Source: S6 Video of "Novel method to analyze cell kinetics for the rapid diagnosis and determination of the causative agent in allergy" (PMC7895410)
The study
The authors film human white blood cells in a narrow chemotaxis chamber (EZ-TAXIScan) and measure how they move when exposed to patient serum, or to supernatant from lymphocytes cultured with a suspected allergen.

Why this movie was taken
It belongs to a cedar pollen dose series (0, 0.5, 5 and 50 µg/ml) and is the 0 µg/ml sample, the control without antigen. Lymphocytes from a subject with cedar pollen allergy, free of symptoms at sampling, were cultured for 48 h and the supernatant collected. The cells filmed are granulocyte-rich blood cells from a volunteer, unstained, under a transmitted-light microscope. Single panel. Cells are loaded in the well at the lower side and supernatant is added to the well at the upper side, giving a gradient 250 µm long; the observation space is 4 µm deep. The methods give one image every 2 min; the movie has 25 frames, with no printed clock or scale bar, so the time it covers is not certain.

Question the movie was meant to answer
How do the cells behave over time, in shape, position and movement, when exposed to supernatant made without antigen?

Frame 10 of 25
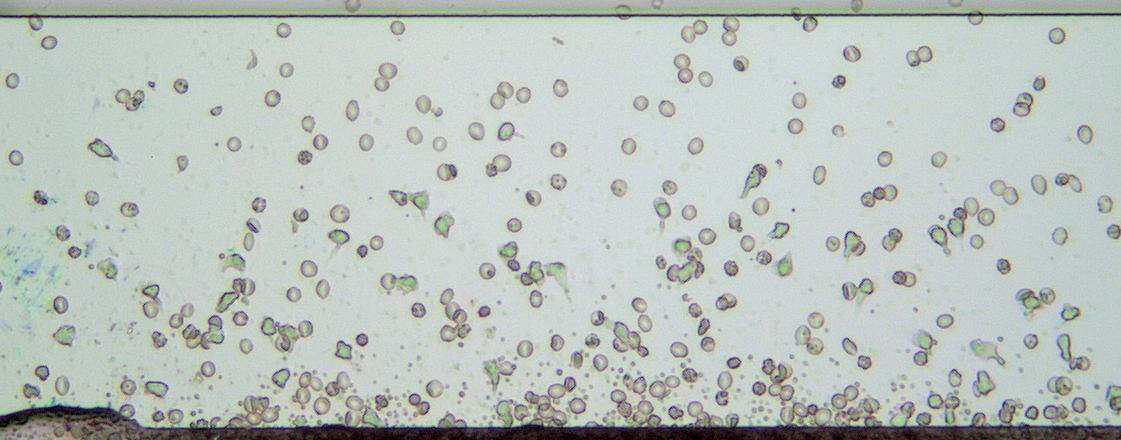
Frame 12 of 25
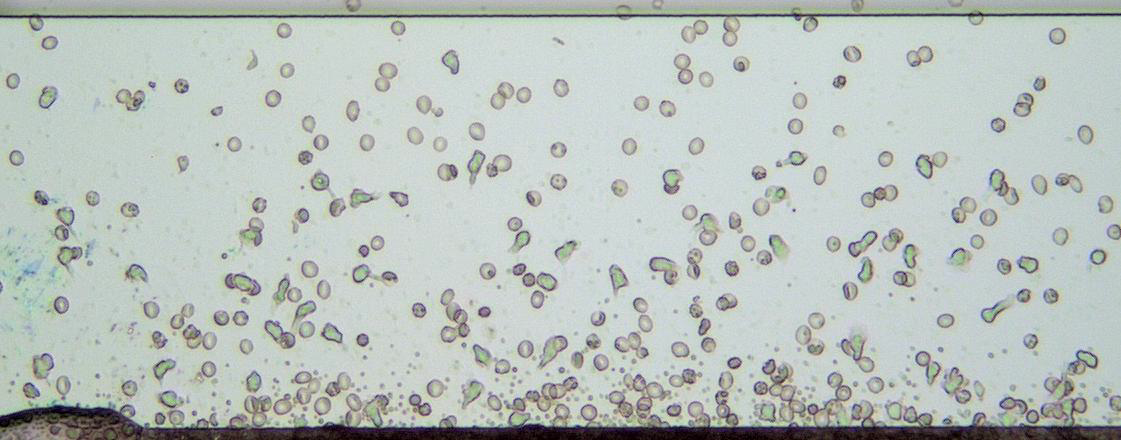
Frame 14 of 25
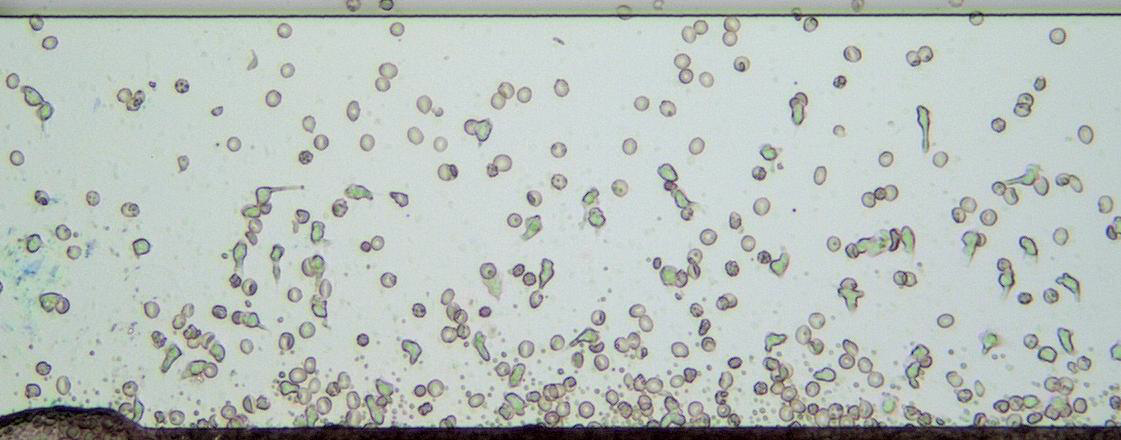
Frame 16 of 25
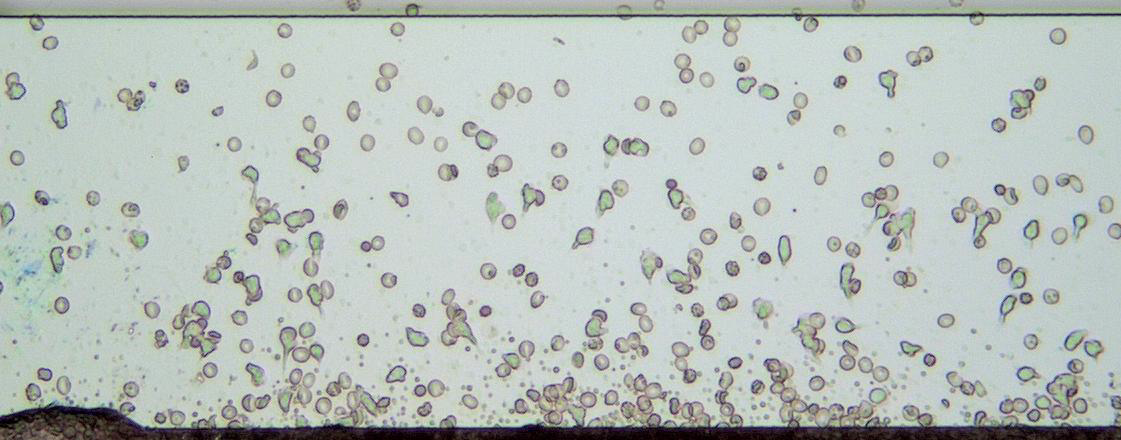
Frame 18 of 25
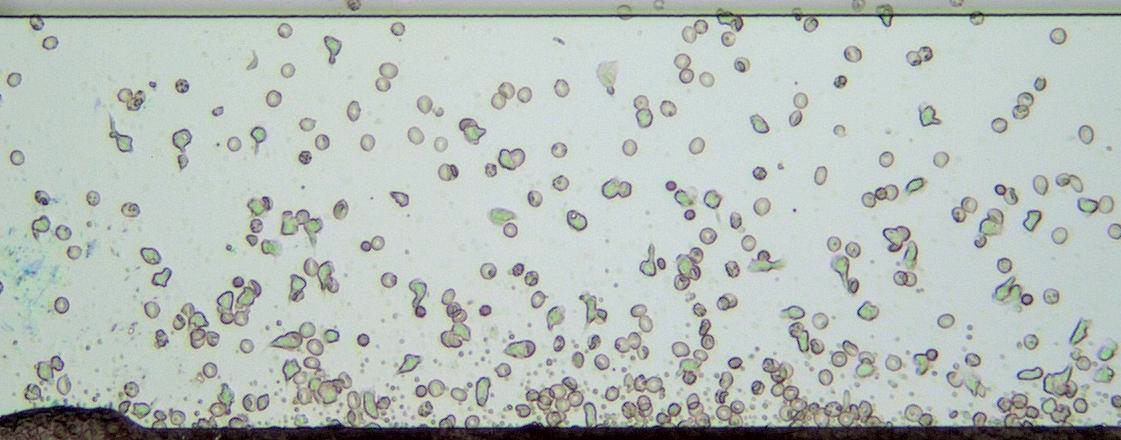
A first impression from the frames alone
Red cells appear to become small, dark and smooth after leukocyte contact, like microspherocytes. Seen: a pale oval red cell beside a folded one is unchanged through frame 10. A leukocyte covers the pair in frames 11-12, and from about frame 13 one of the two is small, dark and misshapen, then small, dark and round by frames 21-24. A second pair, dragged by a leukocyte in frame 12, also leaves a small dark round cell that persists to the end, and by frame 24 three such cells lie close together. Many untouched neighbours keep their full width. Established: leukocytes can nibble membrane from opsonised red cells (trogocytosis), and lost membrane makes a red cell spherical. Inference: contact may remove membrane or trigger spheroid change. Tipping on edge or late crenation could look similar, and identity during overlap is uncertain.

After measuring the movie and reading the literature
Some touched red cells turn small and round
In one movie a few red cells became small, dark and round after crawling white cells touched them, and because others became wider and one rounded cell opened out again, lasting loss of membrane is not shown to be the cause.

The preparation in this control movie contains many red cells, lying almost still between glass walls about 4 um apart while granulocytes crawl over them. The first reader's observation is real. In the clearest case a pale oval is unchanged through frame 10, is covered in 11-12, is left misshapen, and rounds into a smooth dark circle by frame 21, after the leukocyte has gone. Area falls from 178 to 108 pixels. In the second group one cell clearly changes; the other small cell's origin is uncertain.

Is contact responsible? In this movie, 12 of 124 windows with a leukocyte beside the cell showed a shape switch, against 1 of 235 without; at matched height, 12 of 103 against 0 of 126. Repeated windows from one cell make the p values optimistic, one scored switch looks unchanged, and the scorer missed the first reader's own cell. Scored over whole tracks the contrast is weaker: 5 of 46 often-touched cells shrank against 1 of 59 others, and growth was no commoner with contact (1 of 46 against 2 of 59). The association did not replicate in the three other movies scored, two of which have too few untouched cells for a test. The contact claim is therefore limited to S6, where most contacts do nothing.

Is it membrane loss? That is untested and needs dye transfer. Three points weigh against it as a general cause. At least three S6 cells became wider and paler after contact. Of about 11 touched cells that shrank, one clearly reopened from a dark circle into a wide pale disc, and another partly recovered. Shape also changes without contact in the first frames. Other points keep it alive: about nine showed no recovery in the frames viewed, at least three were still small at frame 24, S10 granulocytes appear to take up whole red cells, and the medium held horse serum. The final size suits a sphere of normal volume, so a microspherocyte is not shown, although spherical shape from membrane loss is not excluded.

The best account, at about 60%, is that contact dislodges or presses red cells held near glass and they move between shapes already open to them. Release from glass is inferred, not seen. A contact-evoked calcium or oxidant signal would look the same.

Red-cell shape is not mentioned or plotted in the text searched or in Fig 4, which shows this experiment. The nearest paper opened reports spherocytes after macrophages pit malaria-infected red cells. What remains new is a live, sometimes reversible change after granulocyte contact, in a few cells of one movie.

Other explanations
1. Trogocytosis giving spherocytes: about 20%. For: contact association in S6; at least 3 cells still small at frame 24; S10 granulocytes appear to take up whole red cells; 5% horse serum in the medium could opsonise human cells (inference). Against: 1 clear reversal; opposite changes; no fragment seen. A sphere of normal volume still needs less membrane than a disc, so normal size does not exclude it. Needs membrane dye and Fc blockade; cannot be run here.
2. Contact-evoked signal (calcium entry, oxidants, lysolipids) making transient sphero-echinocytes: about 15%. For: delayed rounding, reversal. Against: nothing measured; opposite changes.
3. Spontaneous glass or medium effect with chance contact: about 5%. For: one untouched S6 cell switches; an untouched S7 cell darkens by frame 4; no replication elsewhere; weak whole-track contrast. Against: 12/103 vs 0/126 at matched height.
4. Tipping on edge or identity swap: some cases, not pair 1, whose intermediates are followed and whose outline is circular for four frames. A swap could also explain the reversal, though no leukocyte is seen beside it at frames 19-21.
5. Segmentation error: at least 1 of the 12 contact switches.

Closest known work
Nearest opened: PMC1552078 (passages). Macrophages co-incubated with malaria-infected red cells pit parasites and 26.9% of red cells become spherocytes. Same: phagocyte contact and spherocytes. Differs: infected cells, macrophages, endpoint assay, measured reduction in membrane-marker binding. Left as new: the change followed live after granulocyte contact in uninfected cells, in both directions, with one clear reversal.
PMC3777198 (passages): review of neutrophil Fc-receptor trogocytosis, citing Fc-alpha-receptor trogocytosis in autoimmune haemolytic anaemia. Same: proposed process. Differs: no live red-cell shape.
Not opened, abstracts seen only: PMC12651043, drug-induced spherulation largely reversed by albumin; PMC10813235, Piezo1 activation, calcium and echinocytes; PMC8906515, storage-induced micro-erythrocytes.
Reversible shape change near glass is established knowledge; no specific paper was found.

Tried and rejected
First segmentation (max channel, low threshold) merged cells and found no small dark cells although some are visible; discarded. The second missed pair 1 while it touched its neighbour; watershed splitting recovers it. One run returned no output and was repeated in parts. The haemoglobin proxy was rejected as proof because of edge refraction. The event-window scorer found other cells but missed pair 1, so its counts are a lower bound. My earlier statements that contact-linked switching repeats in 3 of 4 movies and that the S8/S9 bias supports the contact account are withdrawn: S8 and S9 lack adequate untouched cells.

